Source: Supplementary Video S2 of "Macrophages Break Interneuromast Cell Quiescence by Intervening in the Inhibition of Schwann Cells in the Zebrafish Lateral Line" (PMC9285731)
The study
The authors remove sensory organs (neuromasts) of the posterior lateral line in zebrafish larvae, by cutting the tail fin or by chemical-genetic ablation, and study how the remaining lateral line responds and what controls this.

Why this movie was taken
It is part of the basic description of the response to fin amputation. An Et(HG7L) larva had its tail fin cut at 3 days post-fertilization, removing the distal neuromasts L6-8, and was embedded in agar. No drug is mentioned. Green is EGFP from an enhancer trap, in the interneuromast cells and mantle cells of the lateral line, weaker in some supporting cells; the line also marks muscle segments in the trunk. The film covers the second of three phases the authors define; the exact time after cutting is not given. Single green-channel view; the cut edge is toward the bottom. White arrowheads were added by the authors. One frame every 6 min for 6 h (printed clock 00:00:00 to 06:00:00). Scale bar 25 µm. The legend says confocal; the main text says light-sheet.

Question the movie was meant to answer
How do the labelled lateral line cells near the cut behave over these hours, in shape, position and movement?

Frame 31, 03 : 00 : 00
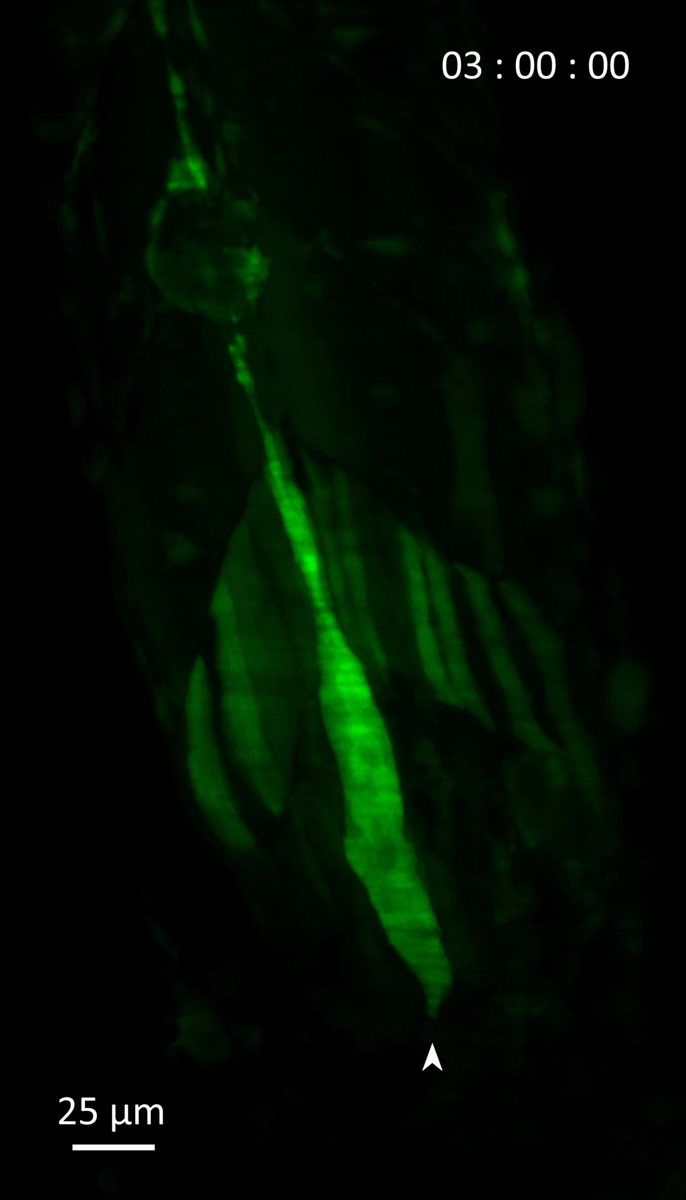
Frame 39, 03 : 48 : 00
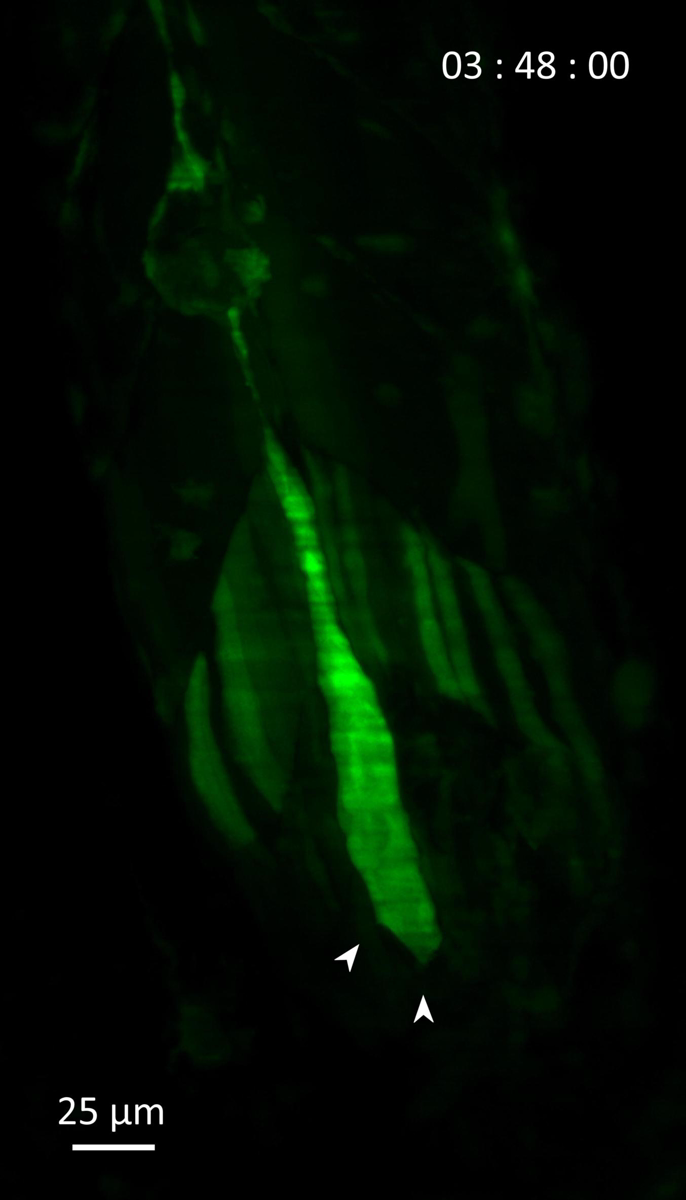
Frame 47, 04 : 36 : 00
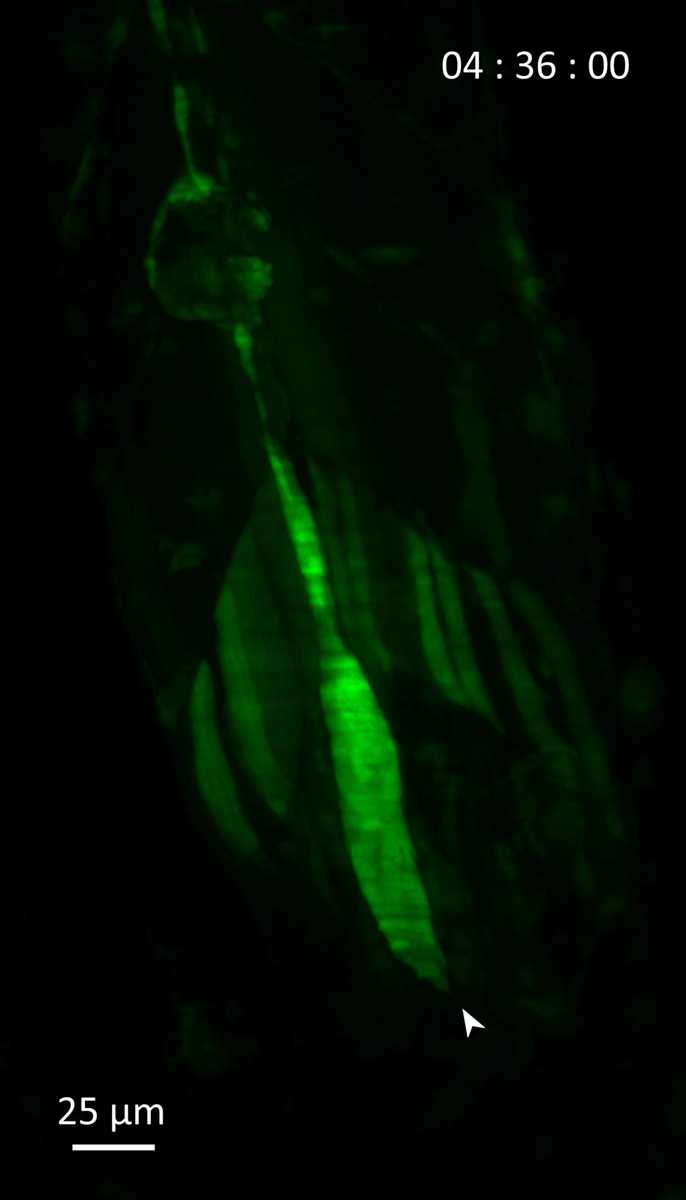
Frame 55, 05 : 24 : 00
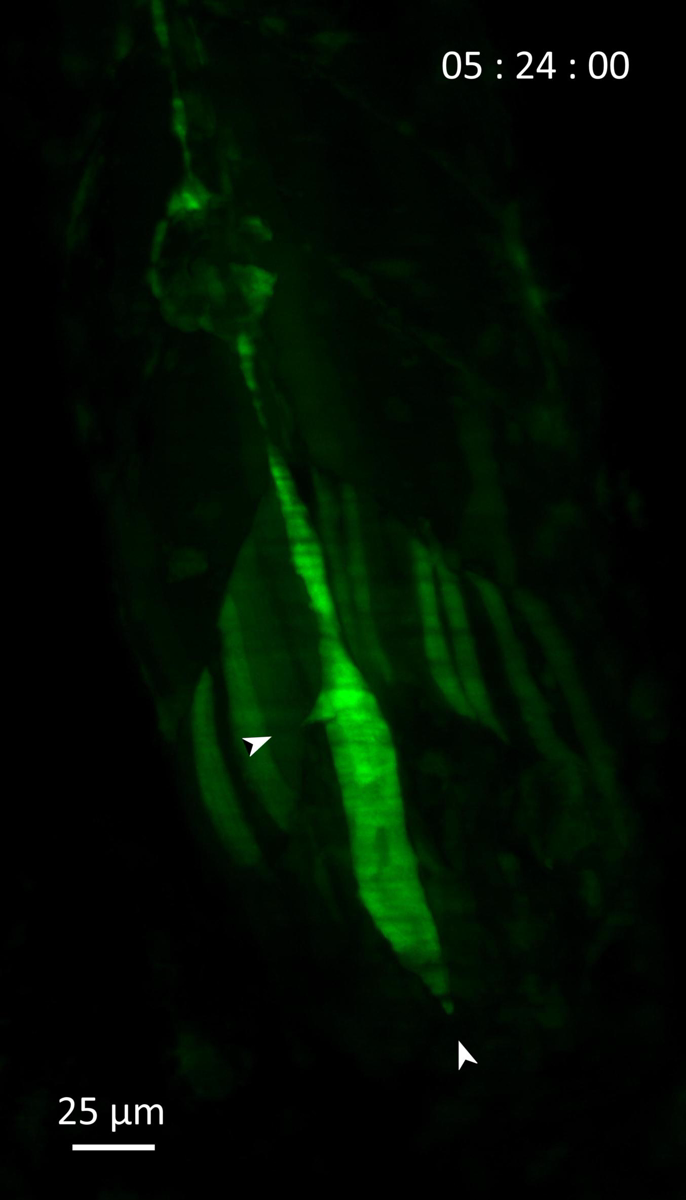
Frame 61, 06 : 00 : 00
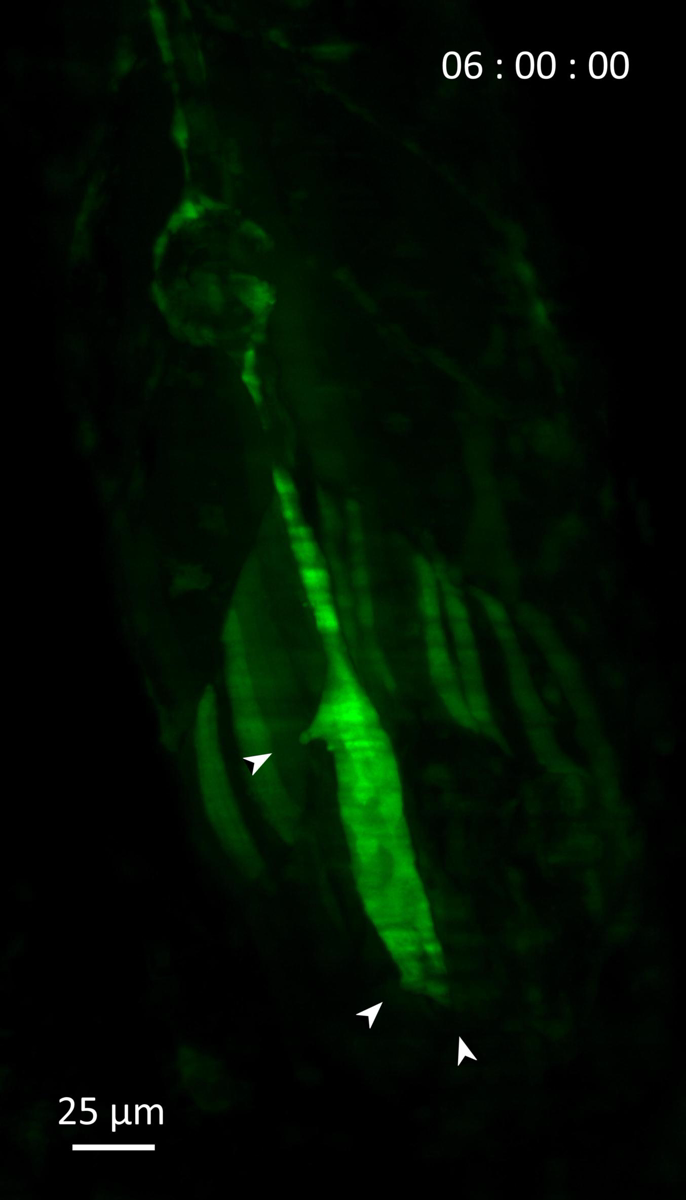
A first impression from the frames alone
One rear follower makes a long-lived sideways hook ending in a knob. Seen: a lateral point appears at 288 min, shrinks to a corner at 306 min, sharpens again by 318-324 min and becomes a hook with a knobbed end by 348-360 min. Tip processes and most other side projections change within a few frames. It points away from the column axis and slightly toward the cut, and a smaller bump lies beside it at 360 min. Inference: a cell at the back is polarised independently of the leaders. It could be starting to leave the group, starting a branch, or holding a stable adhesion. Persistence behind the front is unexpected if stable protrusion belongs mainly to leading cells.

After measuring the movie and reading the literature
A rear cell-group corner grows a sideways hook
In one fish larva repairing its lateral line, a corner at the back of the repairing cell group puts out a small sideways bulge that shrinks once and then grows into a knob-tipped hook about 8 micrometres long over the last 50 minutes; the authors had already marked it and described such rear projections.

First, what could not be tested: with one green projection, no membrane, actin, nerve or macrophage label and no frames after 360 minutes, I cannot show that the hook is one cell, that it is independently polarised, what it touches, or whether it leaves or branches. One test came out against a special rear behaviour: counted as thin processes, the hook lasts 3 frames (59-61), the same as the longest thin process at the front tip (50-52).

The hook itself is real, once, in one larva. After alignment to muscle, with residual error up to 0.7 µm, the left rear shoulder projects 3.2-4.7 µm in frames 49-51, shortens to 2.6 µm at 52 and then extends from 3.8 to 8.1 µm by frame 61. Enlargements show a corner, then a spike at 55 and a knob at 59-61. Sharpness does not jump at onset, so drift into view is unlikely. The first reader's contrast with other sides holds under a shorter-chord test: 1 of 8 side windows has a sustained reach of 3 µm or more (9 frames); one other has a single frame. A looser test does find a small right-side projection near the front in 7 of 7 frames 55-61. Earlier bulges at the same corner are broad and fail the shorter-chord test, so recurrence is weak.

In the one other untreated cluster movie, Video 3, a brief rear spike is visible in about three frames and measured in one; it does not persist. Video 4 has long side processes by eye but is drug-treated. Videos 1 and 5 cannot test it.

The best-supported reading is an ordinary protrusion from the lagging shoulder of the labelled group. The tip stays nearly still, but so does the column beside it, so this says nothing about adhesion. No cell body is seen entering the process. The faint separate spot at frame 56 leaves debris or cell contact possible for the knob.

The source paper already reports visible protrusions at the lagging end in Phase II, and its arrowheads follow this hook. Figures 1-4 and supplement pages 2 and 5 plot no protrusion timing. Non-leading cells of the developing primordium also protrude, biased forward. What is left as new is the time course and knob of a single event; interest is low.

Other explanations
(1) Static or overlapping cell edge brought into view by drift or focus: about 6%. Against: growth over 9 frames relative to muscle with residual at most 0.7 µm, and no sharpness jump at onset. The shift at frame 59 could still have sharpened the knob and second bump.
(2) Knob is debris or a contact with an unlabelled macrophage or other cell: about 10% for the knob, under 5% for the hook. The separate faint spot at frame 56 fits; no macrophage, nerve or matrix label, so untested.
(3) Cell leaving, or a branch starting: about 5%. No cell body is seen in the process by frame 61; the film ends too early to refute it.
(4) Stable adhesion: cannot tell. The tip stays within about 3 µm in frames 55-61, but the column beside it also stays within 3 px, so a still tip is no evidence of anchoring.
(5) Passive corner as the neck narrows: may explain the blunt bulges at 14, 21-24 and 49-54, not the thin spike.

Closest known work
PMC9285731 (source, passages opened) is nearest: same movie, same hook arrowheaded, reported as lagging-end protrusions; left over are only its timing, single shortening and knob. PMC7688310 (passages opened): in the developing primordium, leading, superficial and protoneuromast cells extend protrusions; same is non-leader protrusion, different are stage and forward bias (ours is sideways). PMC4823859 (passages opened): interneuromast cells migrate into the gap and cluster after neuromast ablation; no protrusion dynamics in passages read. PMC3957165 (not opened, abstract): background only.

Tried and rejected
Withdrawn from my first draft: that the front tip protrudes 'at least as continuously' (frames 22-38). That measure also scores the plain taper of the tip; the stricter test gives 1-3 frame runs at the front. Withdrawn: near-fixed tip as a hint of attachment, since the column is equally still. Phase correlation on muscle patches was inconsistent, replaced. First edge kymograph spoiled by arrowheads. Threshold 38 unusable. The thin-process detector also fires on the thin lateral line itself in Video 1, the neck in Video 3 (frames 35-43) and strands in Video 4, so those counts were not used.

